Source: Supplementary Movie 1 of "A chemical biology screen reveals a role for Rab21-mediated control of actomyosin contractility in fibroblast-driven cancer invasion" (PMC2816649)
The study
The authors ask how carcinoma-associated fibroblasts (CAFs) remodel the extracellular matrix and how this affects invasion by squamous cell carcinoma cells. They screen compounds in a gel contraction assay and use siRNA to test whether particular Rab small G proteins, which control vesicle traffic, matter in the fibroblasts.

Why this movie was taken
It is the control for time-lapse films of CAFs in which single Rab proteins were depleted. The yellow label 'all* control' marks control siRNA-transfected cells; no Rab is targeted. The CAFs are plated on a deformable, collagen-rich matrix. It is a single greyscale panel of transmitted light (it looks like phase contrast; the paper does not state the optics), with no fluorescent marker. There are 91 frames; the frame interval, total duration and scale are not given. A 'VIDEOMACH.COM' box seen in some frames is a software watermark.

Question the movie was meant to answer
How do control CAFs behave on a deformable matrix: what are their shapes and protrusions like, how long do protrusions last, do the cells move, and does the matrix around them change?

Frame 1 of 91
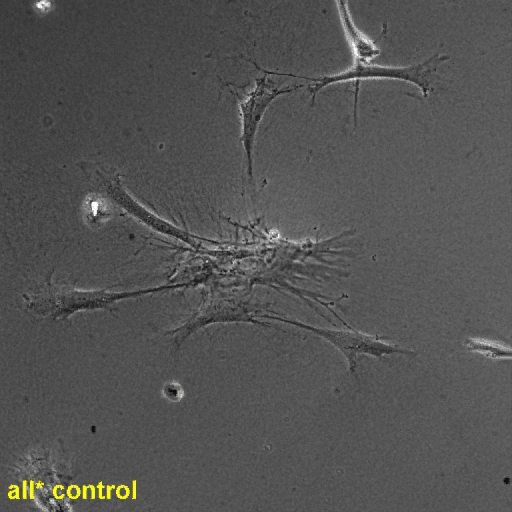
Carcinoma-associated fibroblasts grip a soft, collagen-rich matrix and pull on it. In fibroblasts generally, integrins link collagen to actin, myosin II tenses the actin, and a matrix soft enough to yield is drawn in and its fibres aligned; squamous carcinoma cells can then invade along the remodelled matrix. Rab proteins direct the vesicles that deliver and recycle membrane and receptors such as integrins, so losing one could alter protrusion, grip or force. These cells received control siRNA, so they supply the baseline.

The fibroblasts are already spread, polarised and probably under tension. Long spindle bodies end in branched or fan-like tips, and the upper cell's edge bows inward between its two anchored ends, as expected when contractile cortex is strung between adhesions. Several cells converge in a central cluster, where overlap hides their boundaries, and its margin bristles with thin, finger-like processes. Faint striations run outward from the cluster, including toward the tapered tail of the cell above it. They are probably collagen drawn into line by traction, though very thin cell processes or retraction fibres could look similar. A few small, round, bright bodies are probably poorly attached or dying cells. One frame cannot show which protrusions are growing, how long they last, or whether the matrix is moving.

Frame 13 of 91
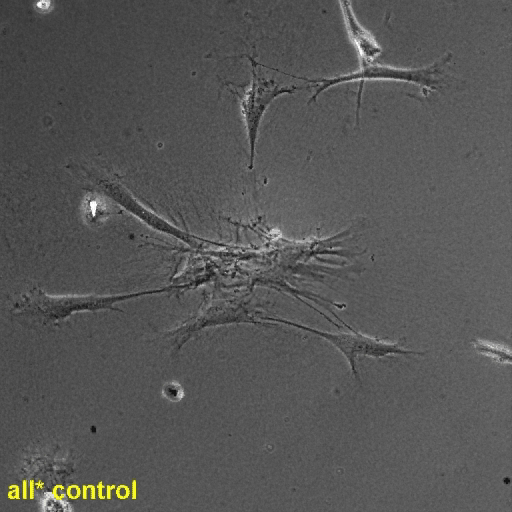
The fibroblasts are pushing out at their free ends while the cluster stays anchored, so the cells elongate more than they travel. The left-hand cell and the spindle above it creep outward, their broad ends advancing away from the cluster and their tails stretching behind; the lower-right cell's tip also lengthens, and the cluster's fingers spread farther. This is probably actin-driven protrusion, with new adhesions forming before old ones let go.

Other sites yield. The triangular cell's tail shortens early, then partly re-extends. A straight strand, probably taut, persists between its repositioned upper process and its neighbour. That neighbour thins at its far lower corner, leaving a small remnant, consistent with a released adhesion, and the cluster's knobbed branches collapse into fewer tips.

The striations below the triangular cell's tail persist while its tip shifts, which favours collagen but does not exclude retraction fibres. Nearby specks barely move, so any matrix displacement here is small: the matrix may be holding tension established earlier.

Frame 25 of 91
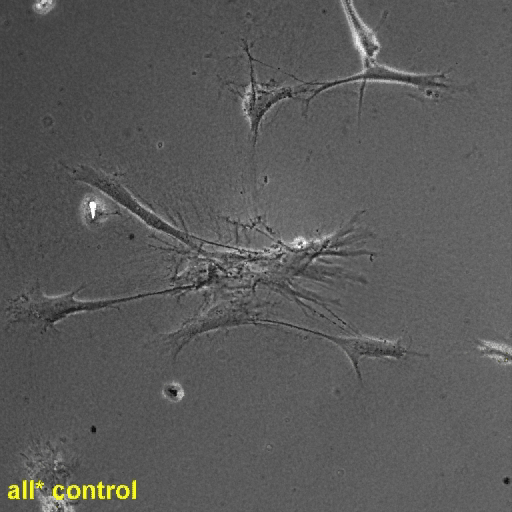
The fibroblasts are now exchanging one anchor for another, and the triangular cell shows this best. Its tail steadily withdraws from the cluster while its opposite process lengthens, so the cell body changes shape more than it travels. Myosin II probably hauls in the tail as its adhesions slip. A thin straight strand remains along the vacated path, leading down to the striations; a taut matrix fibre or a retraction fibre would both look like this. The matrix along that path does not spring back. It creeps about 0.2% of the field width toward the retreating cell, so the shortened tail is probably still pulling, although a weakening pull from the cluster would do the same.

Protrusions have unequal lifetimes. The cluster's right-hand fingers lengthen and re-fan, while its knobbed lower process disappears. The upper spindle's fan narrows and extends at a new angle. Both left-reaching cells keep advancing at their broad ends, with their tails still attached.

Late in the interval, the bright body on the cluster's edge slides outward, probably carried by moving membrane or cortex.

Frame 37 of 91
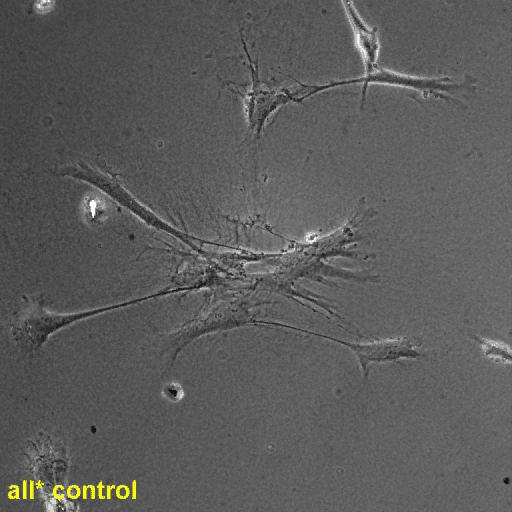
The fibroblasts now move cell mass into protrusions they have already made, and the matrix shows when a front lets go. The lower left-reaching cell first draws its spiky front into a narrow wedge; as it does, matrix on both flanks moves away from the cell, by about 0.5% of the field width on one side and 0.3% on the other. Gel held inward by traction would relax this way when front adhesions fail. The cell then fans out again without advancing its outermost edge much, while its body moves outward and its still-attached tail thins. A small fragment left beside the front as it narrows may be a torn adhesion.

The lower-right cell also shifts outward, and its side spur shortens. In the cluster, the right-hand fingers consolidate into a broader lobe and a gap opens behind it, so overlapping cells are partly separating; matrix beyond that lobe is drawn slightly toward it. The upper spindle extends its free end while losing side branches.

The triangular cell's tail retracts further, yet the strand remains, fainter, and matrix along it shifts further toward the cell, by about 0.4%. Striations around the cluster outlast many protrusions.

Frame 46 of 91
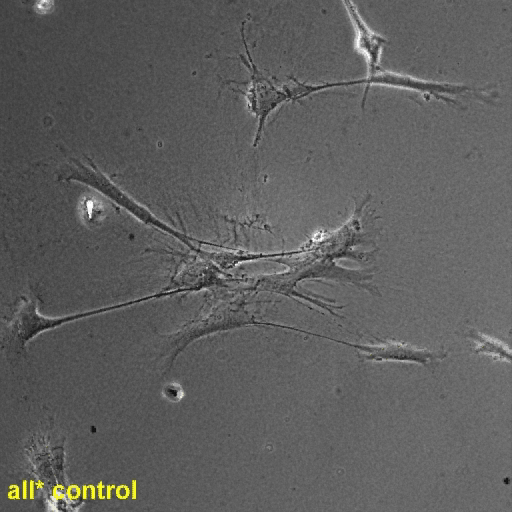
The fibroblasts are letting go of side anchors while keeping their axial ones, which makes them straighter and lets some bodies advance. The lower-right cell shows the sequence: its front creeps outward while its side spur stays attached and shrinks, then the spur is lost within about a frame, leaving a slim spindle still tethered by its long tail. The matrix beside the spur, until then dragged slightly along with the advancing cell, jumps back about 0.2% of the field width in that same frame. Gradual loading followed by elastic release is what myosin II tension on a failing adhesion would produce.

The triangular cell's tail stops retracting. It narrows into a single process and re-extends modestly along the old strand, which may serve as a guide, while the opposite end keeps lengthening.

In the cluster, the central gap elongates and the right-hand fingers enclose a second opening, so cells are thinning or separating under tension. A link to the knobbed material on its upper side breaks, leaving that material behind, probably as a membrane remnant. The remnant and the striations beside it begin to drift together, away from the right-hand cell, so they are moving with the gel.

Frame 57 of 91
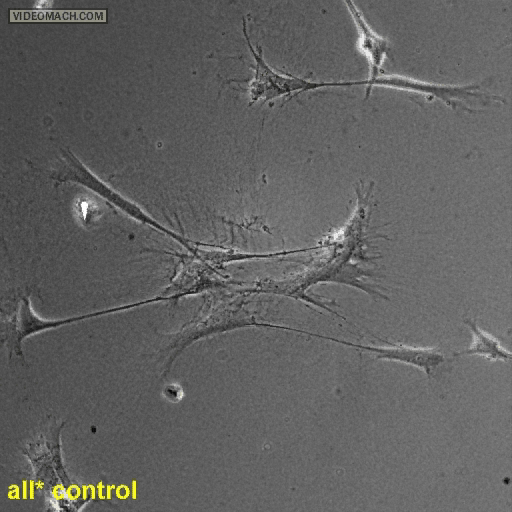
The fibroblasts are pulling themselves into arcs strung between fewer anchors, and one release shows how much the matrix was loaded. The triangular cell's cluster-facing tail shortens steadily, then lets go between frames 53 and 54. In that single frame the strand, the speck beside it and the knobbed material all jump away from the cell, by 0.2 to 0.3% of the field width, after creeping toward it for much of the film. The tail was therefore holding the gel under elastic tension; the strand itself could still be a matrix fibre or a retraction fibre. The cell's body becomes concave and stretches toward its neighbour, as myosin II tension between the remaining adhesions would produce.

In the cluster, the right-hand cell draws into a crescent. Its upper process extends while its small enclosed opening closes, and the bright body travels outward with its edge, probably carried along. The detached knobbed material and the striations keep drifting with the gel, away from this cell and toward the upper spindle's front.

The lower left-reaching cell's fan also narrows into an arc held at two tips. The lower-right cell keeps advancing, grows a new side spur at its front, and nears an incoming neighbour.

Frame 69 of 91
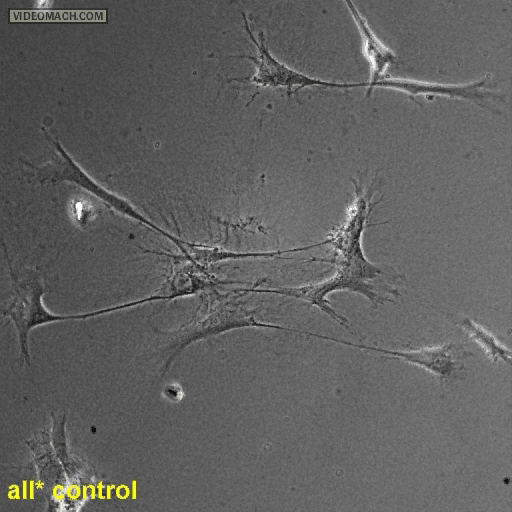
The fibroblasts are alternating between contracting to a few anchors and spreading again, and the gel moves as grip is lost. In the cluster, the right-hand cell loses its outer side fingers, and from about frame 63 to 69 its edge draws into a smooth concave arc between an upper process and a lower lobe. Over those frames the matrix beyond the arc, drawn about 0.7% of the field width toward the cell earlier, springs back by about 0.4%. Failing side adhesions would release the gel and let myosin II tension pull the cortex inward. The cell's sheet toward the cluster thins to cables. Meanwhile the striations and knobbed material at the cables' far end slide 0.6 to 1% away from this cell; its pull on them has probably weakened, though the left-reaching cells may also be hauling.

The lower left-reaching cell refans outward and extends a long lower spike, while the upper spindle's front forks. The lower-right cell broadens its front. Its neighbour withdraws the facing process between frames 64 and 65 and becomes a spindle; contact repulsion is possible, but no clear contact is visible.

The triangular cell narrows, leaving a small fragment behind, and the old strand persists faintly.

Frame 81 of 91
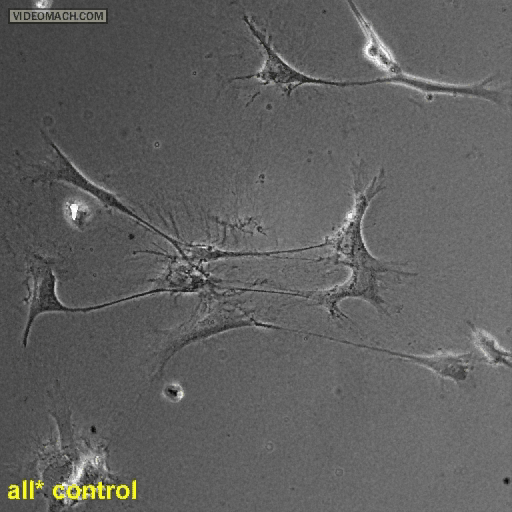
The fibroblasts are now giving up ground where their fronts lose grip. The lower left-reaching cell reverses again: its outer fan collapses, its lower spike thins and shortens, and its body moves back toward the cluster as its tail shortens without letting go, while a thin sheet spreads from its upper end. Myosin II tension along the tail, no longer balanced by front adhesions, would do this, so the tail anchor probably outlasts the front.

The bright cell lying across the long cable between the triangular cell and its neighbour loses its crossing process between frames 75 and 76. The cable then bends up where the cells meet, suggesting they adhere and pull on each other. In the cluster, the right-hand cell's inner edge hollows into an arc and its lower processes withdraw, while its upper tip forks and side fingers reappear. The matrix beyond its outer arc finishes relaxing to near its starting position, whereas matrix ahead of its upper tip is drawn about 0.5% of the field width toward it, so the cell has shifted its traction from flank to tip.

As the lower-right cell advances, its neighbour snaps back its free end between frames 79 and 80. Contact repulsion remains possible, since the two are nearly touching, but no contact is resolved beforehand.

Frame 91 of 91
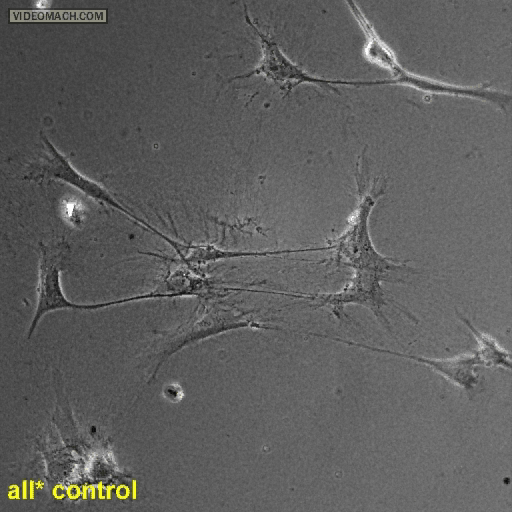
The fibroblasts end the movie still trading grip for tension, with no sign of settling. The lower left-reaching cell keeps backing toward the cluster on its anchored tail, shortening its lower spike and leaving a small fragment where its outer edge had been. Matrix on its flanks spreads away from it, as gel released from traction would. Myosin II is probably hauling the body off weakened front adhesions and tearing some membrane free.

In the cluster, the right-hand cell draws in its broad upper process, while thin fingers remain or extend beyond it; some may be retraction fibres. Matrix ahead of them is still drawn toward the cell. Its inner arc becomes shallower and new lower fingers spread, so neither arc nor protrusion is permanent. The lower-right cell now bridges to its neighbour, and the two stay joined while the neighbour regrows a process from its other side.

Knobbed material and striations have nearly stopped, about 2% of the field width from where they began. Over the whole movie, these control cells cycle protrusions while long axial tethers last, move modestly, and repeatedly stretch and release the gel. Distant matrix hardly shifts, so the movement is local to the cells rather than drift of the field.

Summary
The fibroblasts convert actin-driven protrusion and probably myosin II tension into repeated changes of shape, with adhesion turnover deciding which end yields, and they visibly stretch and release the gel as they do so. Up to about frame 25, free ends advance from a crowded cluster while tails stay anchored. Between frames 45 and 46 the lower-right cell loses its side spur, and between 53 and 54 the triangular cell loses its cluster-facing tail; each time the nearby matrix jumps back within a frame. By frame 69, the right-hand cluster cell has pulled into a concave arc, joined to the cluster only by thin cables, and the matrix outside the arc has relaxed outward. Striations and knobbed material beside the cluster slide about 2% of the field width away from this cell, mostly between frames 40 and 75. The lower left-reaching cell shows that advance is reversible: its front narrows and refans until about frame 69, then collapses, and the body backs along its anchored tail. The lower-right cell bridges to its neighbour by about frame 84. In fibroblasts generally, traction is transmitted through integrins; force and adhesion were not measured here.

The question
The movie answers most of it. Control CAFs are spindle-shaped, triangular or arc-shaped, with fans, fingers and long tethers (frames 1, 46, 69, 91). Fans and fingers are often remodelled within about ten frames, whereas some axial tethers span most or all of the movie; lifetimes in minutes cannot be given. Cells move modestly, through local advance, retraction and separation. The matrix does change: near cells it is commonly displaced by 0.5 to 2% of the field width, while distant matrix hardly moves. Part is elastic, since matrix beyond the right-hand cell's arc is drawn in by 0.7% and returns almost to its start by frame 81; the cluster's striations do not return. A dark speck that stays still while matrix around it moves is probably optical dirt. In the companion film labelled Rab21 siRNA, cells stay compact with short protrusions, and the matrix shifts less (median about 0.2% against 0.5% here). One field each, with different cell numbers, cannot by itself establish a Rab effect.

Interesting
First, adhesion loss and matrix recoil coincide (frames 45 to 46, 53 to 54, 63 to 69). In synthetic fibre matrices, mesenchymal cells stretch fibres and spring forward when adhesions fail, and this needs myosin activity (PMC6414652). These CAFs recoil the gel without clear long leaps. I am confident of the recoil, less so that it propels cells. Beads in the gel, with and without myosin inhibition, would test it. The cluster-side slide as the right-hand cell loses grip hints that its cables carried force; laser-cutting one would show this.

Second, knobbed material detaches near frame 43 and then travels with the gel to frame 91, so it is anchored to matrix rather than to the cell. CAFs elsewhere leave β5-integrin-anchored membrane tracks that guide cancer cells (PMC10431708). I am fairly confident it is left behind, unsure what it is. Membrane dye with β5 integrin and migrasome markers, then following cells that meet it, would help.

Third, the neighbour snaps back twice as the lower-right cell approaches (frames 64 to 65 and 79 to 80), yet the cells then stay bridged to frame 91. Repulsion may give way to adhesion, or the retractions may be coincidental. Confidence is low from one pair. Scoring many collisions, with N-cadherin imaged and depleted, would test this.

